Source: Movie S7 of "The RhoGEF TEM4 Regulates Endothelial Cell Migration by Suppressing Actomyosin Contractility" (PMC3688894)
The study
The authors use shRNA to deplete TEM4, an activator of Rho family GTPases, or RhoC, one of its targets, in human umbilical vein endothelial cells (HUVECs) in culture, and examine cell migration, the actin cytoskeleton and cell-substrate adhesions.

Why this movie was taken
It shows the actin cytoskeleton in living HUVECs infected with lentivirus encoding RhoC shRNA; a separate movie shows cells with a non-specific control shRNA. The single greyscale channel is Lifeact, a marker of F-actin (brighter means more labelled F-actin). The caption says it is fused to tRFP, while the main text describes GFP-Lifeact for this experiment. Spinning disk confocal, one panel, 1 frame per min for 120 min (120 frames), no printed clock. The white bar at lower left is 10 µm.

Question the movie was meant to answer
How do the cell edge and the actin filaments near it behave over time in a cell depleted of RhoC?

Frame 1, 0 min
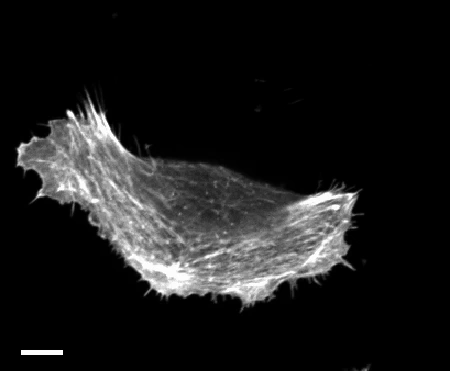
A single HUVEC, about 80 µm across, is spread on its substrate, with Lifeact reporting its F-actin. In migrating cells generally, Arp2/3 and formins assemble actin that pushes the front membrane outward, while myosin II pulls on bundles anchored at adhesions, restraining the edge and drawing in the rear. RhoC, acting through ROCK and formins, is expected to favour contractile bundles. In cancer cells RhoC has mainly been linked to formin-driven protrusion (PMC3818223), whereas blocking ROCK leaves several lamellipodia competing (PMC7380942), so its depletion could alter both pushing and confinement. The experiment asks how the edge and its nearby filaments behave with RhoC depleted.

The cell is asymmetric but not clearly advancing. Its long convex margin is scalloped and studded with short spikes, probably filopodia or retraction fibres, and lacks the broad, continuous F-actin rim expected of an active lamellipodium. The opposite margin is smooth and mostly concave, as if under tension between two corners where dense bundles converge; the fine fibres trailing from these corners suggest membrane pulling away from adhesions. Behind the convex edge, many bundles run roughly parallel to it, like transverse arcs, so depletion has not abolished bundled actin. The dimmer central region is probably the thicker cell body around the nucleus, lying partly above the focal plane.

One frame cannot show which margins are advancing, and any RhoC-specific effect needs the control movie.

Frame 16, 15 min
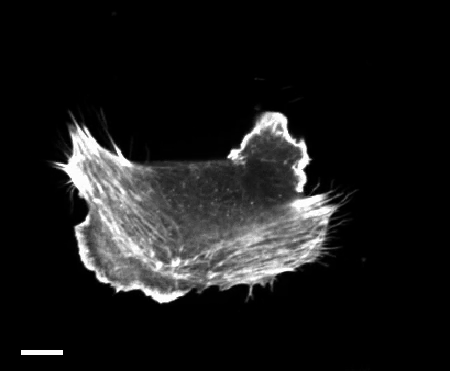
The cell is breaking its initial asymmetry: it starts two separate lamellipodia while withdrawing its corners. One emerges from the smooth concave margin, as a small F-actin-rich ruffle by 5 min that reaches about 15 µm out by 15 min. The other starts by 5 min as a bud on the convex flank, then widens along that margin and replaces its spiky edge with a continuous bright rim. Both have few bundles behind the rim, which suggests freshly assembled branched actin, probably driven by Rac and Arp2/3.

Meanwhile the flat lobe beyond one corner collapses by roughly 10 µm into a dense F-actin mass, and the opposite corner draws in more modestly, leaving fine fibres. Actomyosin contraction therefore probably still works in this depleted cell. Retraction may free membrane and actin for the new protrusions, though the overlap in timing does not prove it.

The rest of the convex margin stays spiky and withdraws about 3–5 µm, so protrusion has begun on both long margins without either becoming a single front.

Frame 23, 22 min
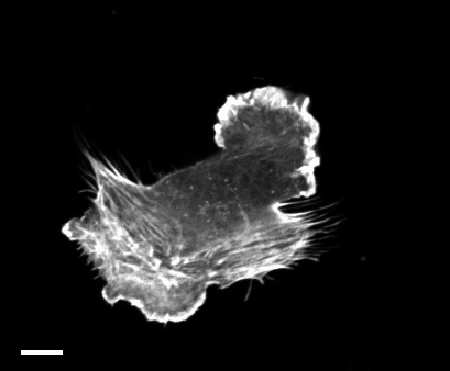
The cell keeps two opposed protrusions going while contraction strips away the corners between them. The lamellipodium on the formerly concave margin gains the most, spreading into a fan and advancing about 6 µm (just under 1 µm/min). Its F-actin rim broadens by 17–18 min and then turns lumpy and streaked, suggesting rapid, probably Arp2/3-driven assembly with some ruffling or folding back. A thin bundle across its base continues the line of the old concave edge, so the new sheet seems to have grown past that cable without dismantling it.

The opposite lamellipodium breaks up: one lobe still advances about 5 µm, but the flank beside it turns ragged and withdraws from about 20 min, with denser F-actin behind it, leaving only a small separate lobe. Protrusion there is local and short-lived.

Both corners pull in by roughly 5–7 µm, leaving retraction fibres, which strengthens the case that contractility persists. Neither protrusion has yet become the sole front.

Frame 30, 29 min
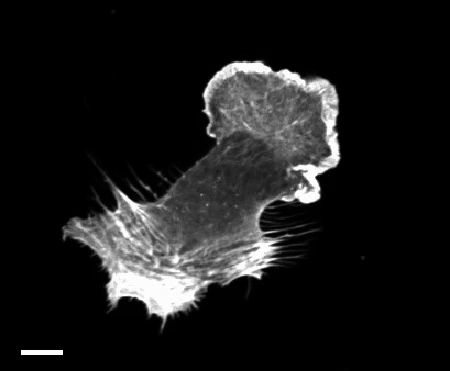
The cell now resolves its competition between fronts: the fan becomes the dominant lamellipodium and the opposite side turns into a rear. The fan advances about 6 µm (again just under 1 µm/min) and widens, keeping a thick F-actin rim. From 24–26 min, fine filaments become clearer behind this rim, converging toward the fan's base; they may be lamellipodial actin reorganised into thin bundles. The cable I described as persisting across the base is no longer distinct, so it has probably been remodelled or disassembled.

The opposing lamellipodium loses its bright rim by 24 min, then condenses into a dense F-actin mass with a spiky, slightly withdrawn edge. This suggests that protrusive assembly stopped before the sheet contracted, although thickening could also brighten it.

Both corners draw in by roughly 8–10 µm, leaving retraction fibres, so the cell narrows behind the fan. RhoC depletion thus still permits front–rear polarity here, while a small ruffle folding beside the fan shows that protrusion is not perfectly confined.

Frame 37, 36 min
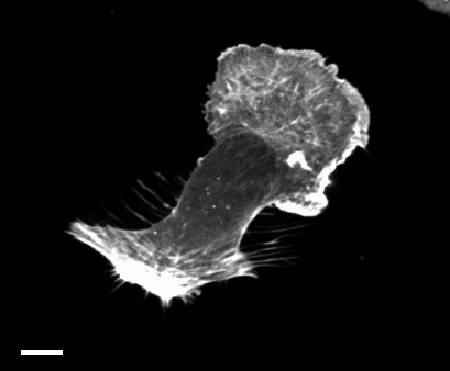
The cell is now steering: assembly fades along one half of the fan and concentrates on the other. Around 32–34 min the thick F-actin rim thins along the far edge and the flank opposite the small ruffle. That flank stalls and turns finely serrated, while the ruffle-side flank keeps a broad rim and advances about 7 µm (1 µm/min). Behind the thinned rim, short filaments and thin bundles multiply, probably as branched lamellipodial actin is reorganised into lamellar actin, perhaps around new adhesions.

The small ruffle, which I took as imperfectly confined protrusion, is being absorbed into the front. The margins of ruffle and fan become continuous, leaving a dense F-actin patch inside the sheet by 36 min, probably the remnant of the fold between them.

The rear shortens, pulling in by about 4–7 µm with its fastest visible step between 32 and 34 min, and its ragged margin straightens into a dense band. Rear contraction and detachment therefore continue despite RhoC depletion, though residual RhoC or RhoA could be driving them.

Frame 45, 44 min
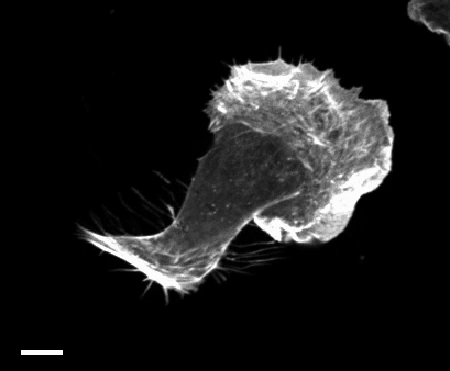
The cell completes its turn: the fan's stalled half becomes a contracting margin while assembly shifts to the other flank. The far edge withdraws steadily by about 4 µm, leaving spikes. From 39 min, bundles behind it gather into a dense band roughly parallel to the edge, resembling a transverse arc, probably as myosin II compacts lamellar actin between adhesions.

On the ruffle-side flank, the thick F-actin rim first smooths into a continuous band. Between 41 and 43 min a thin sheet bursts several µm beyond it near the cell body, while the fan's outer flank advances about 5 µm overall. Protrusion thus restarts locally, ahead of older dense actin. The dim cell body spreads toward this side, as if following the new front.

The internal F-actin patch vanishes between 37 and 39 min, fitting a transient dorsal ruffle or fold.

The rear narrows further: its corner nearer the new front retracts about 7–8 µm, mostly between 38 and 41 min. A neighbour comes into view but makes no visible contact, so contact is unlikely to explain the turn.

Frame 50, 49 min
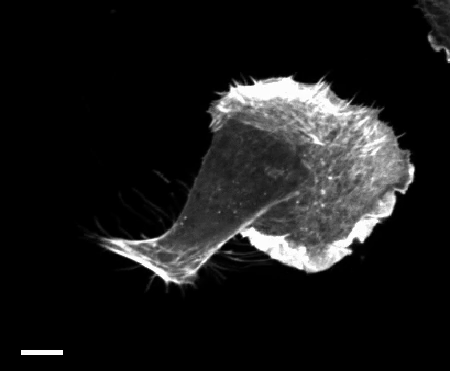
The cell consolidates its new front by adding sheet in short local bursts while dismantling the old one. The thin sheet that burst past the older dense actin loses that inner band by 46 min, leaving one narrow F-actin rim; the band either depolymerised quickly or was a ruffle that flattened. A lobe then pushes out at 46–47 min, its neighbours fill in by 48, and another surge follows, giving about 7 µm in all (roughly 1.4 µm/min on average). The lamellipodium also creeps rearward along the cell flank. The outer flank advances about 5 µm, then stalls by 48–49 min as its rim thins, so protrusion remains patchy.

The former far edge withdraws about 4 µm, absorbing the thin strip beyond its arc-like band into a dense, spiky margin. This supports active compaction, probably by myosin II. Bundles nearby align towards the shrinking edge, perhaps anchored at adhesions.

The rear tip holds until 47 min, then slips inward 4–5 µm, suggesting adhesions yielding to sustained tension.

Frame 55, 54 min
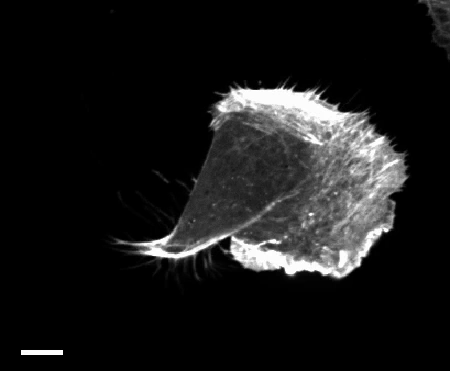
The cell pauses in its forward push while its rear narrows to a single tail. The front pushes out about 2–3 µm until 52–53 min, when a thin sheet again bulges beyond a denser F-actin band. By 54 min part of its edge has slipped back by 1–2 µm and become lumpy and streaked. The sheet probably lifted and folded into a ruffle because weak adhesion could not hold it, though local loss of assembly could look similar. The corners of the front, next to the tail and at the outer side, still fill out by 3–5 µm.

On the outer flank, the last rim fades and the margin withdraws about 2 µm, becoming serrated. From 52 min, long oblique bundles sharpen behind it, probably anchored at adhesions as lamellipodium turns into contractile lamella. The former far edge also withdraws 2–3 µm.

The broad rear corner retracts steadily by about 6–7 µm, leaving fibres, while the neighbouring tip slips about half as far and thins into fibres. The tip's adhesions probably yield more slowly, so tension gathers the rear F-actin into dense cables along a smooth concave margin.

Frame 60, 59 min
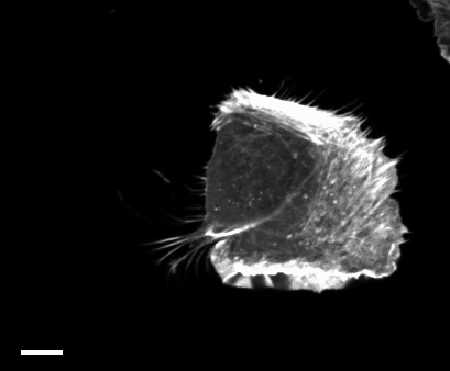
The cell now pulls in its tail and, after a pause, pushes its front forward again. The rear tip retracts about 10 µm, roughly 2 µm/min and without an obvious jump, leaving splayed retraction fibres. Its adhesions are probably peeling in succession under actomyosin tension, so tail release clearly still works in this RhoC-depleted cell.

At the front, the folded, F-actin-dense margin makes little net progress until 57 min. Meanwhile, protrusion shifts to the outer corner, where a thin lobe fills the notch by 57–58 min, then stalls with a lumpy edge. By 59 min a patchy sheet extends about 3 µm beyond the dense front band, and the lamellipodium has crept about 5 µm rearward along the cell flank. The relaxing tail might release membrane or tension for this, but the timing is only suggestive.

The former far edge and upper outer flank withdraw about 2 µm further, their oblique bundles persisting.

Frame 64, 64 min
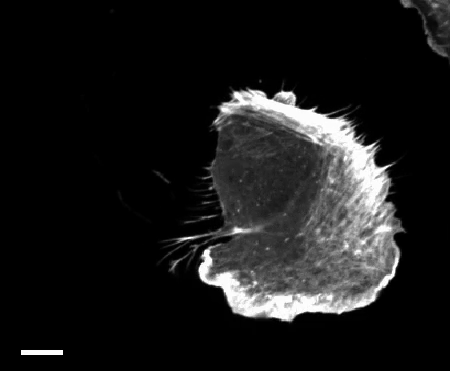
The cell commits to its new front, and the lamellipodium grows almost continuously around its base. The centre advances about 7–8 µm, nearly 2 µm/min overall and fastest before 62 min, then slows as the outer corner fills into a smooth curve with a narrow F-actin rim. The dense band behind the earlier sheet breaks up at 61–62 min, leaving a dimmer, finely filamentous lamella, so front actin probably turns over quickly rather than piling up. Next to the tail, a lobe creeps about 3 µm rearward, separated from the main front by a notch; protrusion there remains poorly confined.

The tail draws in by another 4–6 µm. Its long curved cable fades to a short stub, suggesting disassembly as adhesions release and load falls.

The former far edge withdraws 1–3 µm on its outer side and grows denser. At 63–64 min a sheet about 5 µm wide emerges there, with an F-actin rim from the start and a smaller one beside it. These are probably ruffles or nascent lamellipodia rather than blebs, whose membrane usually swells ahead of its actin.

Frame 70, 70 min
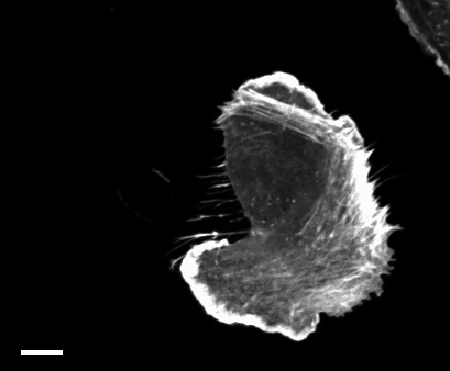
The cell reopens protrusion at its old far edge while turning its main front toward the tail side. From 66 min the small rimmed outgrowths there join and widen into a flat sheet with its own F-actin rim, reaching 5–6 µm out by 68 min, then spread sideways. The dense margin beneath resolves into dimmer parallel cables that stay in place, so new sheet, probably Arp2/3-driven, grows past a contractile band without removing it. A second small ruffle appears beside it at 68 min.

At the main front, the lobe near the tail fuses with its neighbour by 65–66 min, advances 4–5 µm, and wraps its rim toward the tail. The outer corner loses its rim, turns serrated and withdraws about 2–3 µm, with oblique bundles sharpening behind it.

The body's rear margin draws in by up to 4–5 µm, leaving retraction fibres as the tail stub fades. Contraction therefore continues, but protrusion remains poorly confined; attributing that to RhoC loss needs the control.

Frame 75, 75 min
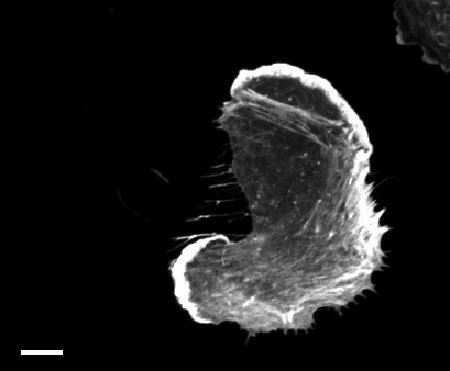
The cell now splits its protrusion between two opposed fronts, each strengthening as the margin between them contracts. At the old far edge, the new lamellipodium and the small ruffle beside it merge by about 72–73 min. Their shared F-actin rim thickens into a smooth arc, advancing about 2 µm at its crest and more where the gap between them fills. The ruffle was therefore a second site of the same expanding front. The cables beneath persist but dim and splay at the end nearer the flank, so the former contractile band is probably losing tension or filaments there.

The main front contracts its protrusive zone instead: its rim fades from the outer corner at 71–72 min and along the adjoining margin by 74–75, leaving serrations and condensed bundles. Only the tail-side sector keeps a thick rim, gaining 2–4 µm.

The spiky convex flank withdraws 1–2 µm. Competition for Rac activity or actin is possible, but both fronts coexist, so neither has suppressed the other.

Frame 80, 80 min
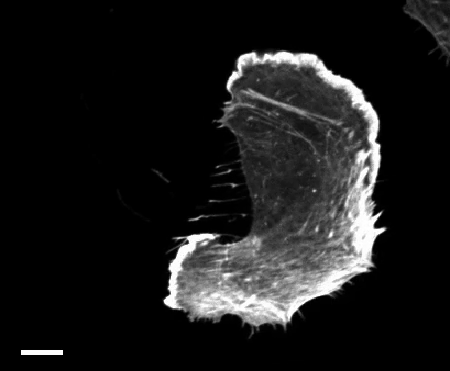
The cell now shifts its protrusive balance toward the old far edge, whose lamellipodium invades the neighbouring contractile flank. The crest advances about 2–3 µm and the convex side about 4 µm. From 78 min, the F-actin rim runs some 10 µm down that flank, covering part of the spiky margin that had been withdrawing. The dense bundles there stay in place behind the new sheet, so protrusion, probably Arp2/3-driven, again starts ahead of contractile actin. By 80 min the rim is notched, suggesting uneven assembly or early ruffling.

The parallel cables inside thin to one straight bundle and a few faint curved strands, supporting the disassembly or loss of tension I suggested earlier.

The tail-side front weakens: its rim narrows with little net advance, and its outer sector retracts into serrations. Between the fronts, the convex margin pulls in about 3–4 µm and condenses into a smoother concave edge, while the opposite body margin withdraws about 2 µm. The balance between fronts is therefore tipping, though neither has disappeared.

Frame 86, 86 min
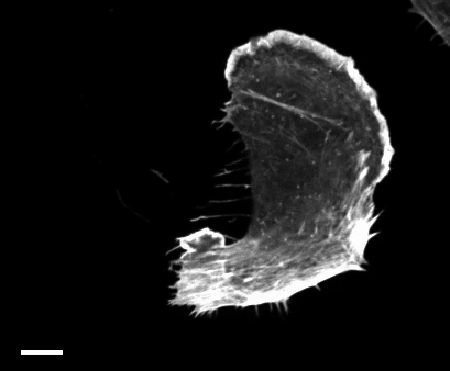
The cell now reverses its polarity: the old far edge takes over as the main front while the tail-side front collapses. The crest advances about 5 µm (just under 1 µm/min) and the convex side 3–4 µm. Between 82 and 85 min the rim pushes out as separate lobes, which merge into a smoother, narrower F-actin band by 86, suggesting locally staggered, probably Arp2/3-driven assembly. Its spread down the contractile flank reverses, as the lower end of the rim is lost from 82–83 min.

The straight bundle stays in place as the front leaves it behind, so it is probably anchored at adhesions; the curved strands beneath it nearly vanish, probably through disassembly.

The tail-side front loses its rim by 83 min and becomes serrated, sparing only a small ruffle-like lobe at its corner. From 84 min the neighbouring ragged margin draws in 4–5 µm and straightens into a dense band, probably compacted by myosin II. RhoC depletion thus permits polarity here, but not a lasting direction.

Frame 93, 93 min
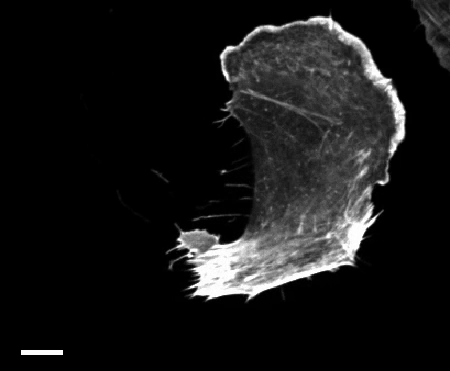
The cell consolidates its reversed polarity: the new front keeps advancing while the former tail-side front becomes a contracting rear. Protrusion shifts away from the crest towards the convex shoulder, which gains about 6 µm (just under 1 µm/min). From 89 min this front divides into two lobes separated by a shallow notch, showing that assembly is still locally staggered. The rim narrows on the inner side of the crest and at the lower end of the flank, where only a thin-edged sheet remains.

Behind the crest, a fine F-actin meshwork with a faint arc-like band emerges from 89 min, probably lamellipodial actin being reorganised into lamella. The straight bundle still holds its place, consistent with anchorage.

At the rear, the small ruffle-like lobe loses its bright rim by 91 min and stays behind as a dim flap, probably still adherent. The ragged end beside it draws in about 5 µm and becomes denser, as expected from actomyosin compaction. RhoC depletion has not prevented coordinated front advance and rear contraction here.

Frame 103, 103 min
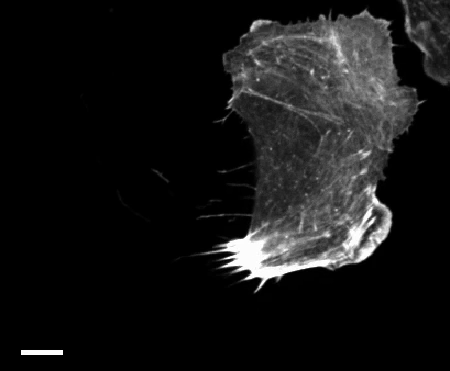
The cell shuts down its main front and starts another at its rear corner, so polarity again fails to last. The convex shoulder still surges about 6–7 µm, but its F-actin rim thins from the inner crest and flank, breaks up by 98–100 min and is gone by 103, leaving a serrated edge. Behind it, the faint band I noted earlier sharpens by 100 min into a distinct arc with finer bundles, probably as lamellipodial actin is reorganised by myosin II. The straight bundle remains fixed.

The gap to an approaching neighbour closes from about 12 µm to 2–3 µm. The rim begins to fail at 94–98 min, on the sides away from that cell and while it is still 5 µm or more off, so contact probably did not start the collapse. The last, neighbour-facing piece of rim disappears only once the gap is narrow, so fine contacts below detection could have hastened that step.

At the dense rear corner, a small ruffle appears by 100 min and widens into a rimmed lamellipodium about 5 µm deep by 103, outside the older cables. The opposite rear tip draws in about 7–8 µm, absorbing the flap by 98–100 min and leaving tapered spikes. The flap's adhesion was therefore only temporary, and contraction persists alongside poorly confined protrusion.

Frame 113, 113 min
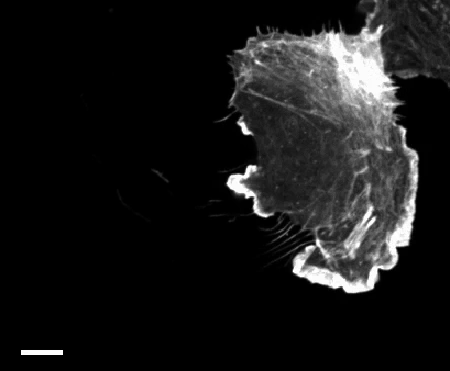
The cell reverses again: its rear corner becomes the main front while the old front collapses into a contractile rear. The lamellipodium first spreads around the corner, then from 107–108 min runs up the adjoining flank, advancing 5–7 µm on both sides with a thick, lobed F-actin rim. The short dense bundles behind it stay in place, probably anchored at adhesions.

The old rear tip draws in steadily by about 14 µm, leaving retraction fibres, and its dense F-actin shrinks to a thin cable, probably through disassembly as load falls. On the concave margin, a bud appears by 108 min and grows into a lobed ruffle several µm long; a second starts by 111. Several edge regions thus protrude at once.

At the old front, F-actin is already brightening when the interval begins; oblique bundles then sharpen from 105–106 min and compact into a dense mass as the shoulder withdraws. A spike first bridges to the neighbour at about 104–106 min, and the neighbour's ruffle lies against the corner by about 108. Contraction therefore began before visible contact, but its steepest part follows it, so contact probably reinforces it, as in contact inhibition of locomotion.

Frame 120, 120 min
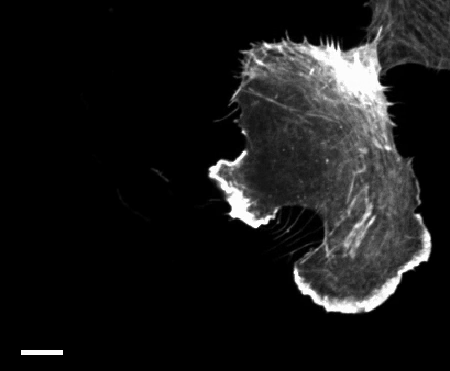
The cell consolidates its new front by merging separate lobes into one arc, while a second front keeps growing on the concave margin. By 117 min the lobed F-actin rim is nearly continuous, and it advances about 5 µm by 120. Its rim is lost from the upper flank downward from 114–115 min, leaving a serrated edge that withdraws 2–3 µm. Fine filaments appear behind the moving rim, probably as lamellipodial actin becomes lamella. The short dense bundles stay fixed, consistent with adhesion anchorage.

On the concave margin, the larger ruffle extends about 5 µm and broadens, whereas the smaller bud fades by 119–120 min. Between the two fronts, the edge pulls into a smooth arc with retraction fibres, suggesting tension.

The old front withdraws another 2–3 µm, still dense and spiky beside the neighbour. Over two hours, this RhoC-depleted cell keeps contracting and protruding but holds no lasting direction; whether RhoC loss causes that needs the control.

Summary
A HUVEC moves by assembling F-actin at its edge, reorganising it into anchored bundles and contracting other margins. Depleted of RhoC, this cell did all three but kept changing direction. By 15 min it had started two opposed lamellipodia and was drawing in its corners. By 29 min one fan dominated, advancing at about 1 µm/min. The fan turned at 36–44 min, and its old edge condensed into dense bundles while its tail retracted, first in slips and then steadily at about 2 µm/min (49–64 min). From 63–66 min the condensed edge protruded again, and by 86 min it was the main front. That front lost its F-actin rim by 103 min, beginning before an approaching neighbour made visible contact, and contracted, while a rear corner became the next front (103–113 min). At 120 min, this front coexisted with a second on the concave margin. New sheet was probably Arp2/3-driven; withdrawal, with bundles and retraction fibres, was probably myosin-driven by residual RhoC or by RhoA. Neither was measured.

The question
The movie clearly shows the edge behaviour of one depleted cell: broad lamellipodia start at several sites, spread along the margin, stall and withdraw within tens of minutes (15, 36, 64, 86 and 120 min). Advancing edges carry a dense F-actin rim, with a sparser, fine meshwork and few thick bundles behind it (86, 120 min). When the rim fades, oblique bundles and arcs appear and compact into a dense, spiky margin (44, 64, 103–113 min). Thus bundling and contraction persist, but protrusion is poorly confined and direction is unstable.

The control cell of the same study, filmed for 68 min, is steadier. It newly covers about 11% of its area in 15 min, against about 32% over the matching period here, and after an hour its footprint overlaps its starting one by 61%, against 27%. Long bundles persist through its centre and most of its protrusions are small, although it too opens a larger one on a concave margin late on. The contrast fits a role for RhoC in confining protrusion, perhaps through ROCK, whose inhibition gives several competing lamellipodia in breast cancer cells (PMC7380942). With one cell each and no knockdown check in the movies, it does not prove one.

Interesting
Two opposite regions alternate. The upper edge is rimmed at 29 min, dense and spiky at 64, rimmed at 86 and dense at 120; the lower region does roughly the reverse, with overlap around 70–80 min. Their area changes are moderately anticorrelated (r about −0.5), which is partly expected in a cell whose total area stays nearly constant. It could also reflect competition for Rac, actin or membrane tension. Confidence is moderate for the pattern, low for regular oscillation. Longer movies with Rac and RhoA biosensors, in control and depleted cells, would test it.

One straight bundle moves less than 0.5 µm from about 75 to 120 min while fronts pass beyond it and retreat, yet it dims to about a third while the whole cell's signal falls only about 10%. It is probably anchored at long-lived adhesions and slowly losing filaments. Its position is certain, anchorage is not. Paxillin imaging, bleaching and laser cutting would test anchorage, turnover and tension.

Short Lifeact-positive fragments remain on the substrate where the cell left retraction fibres, present from about 59 to 120 min; one matches a fibre tip at 36 min. They may be stable, adhesion-bound remnants, perhaps related to migrasomes, which form at the tips and junctions of retraction fibres (PMC11473597). Detachment is likely, identity uncertain. Membrane, integrin and tetraspanin markers with phalloidin would help.

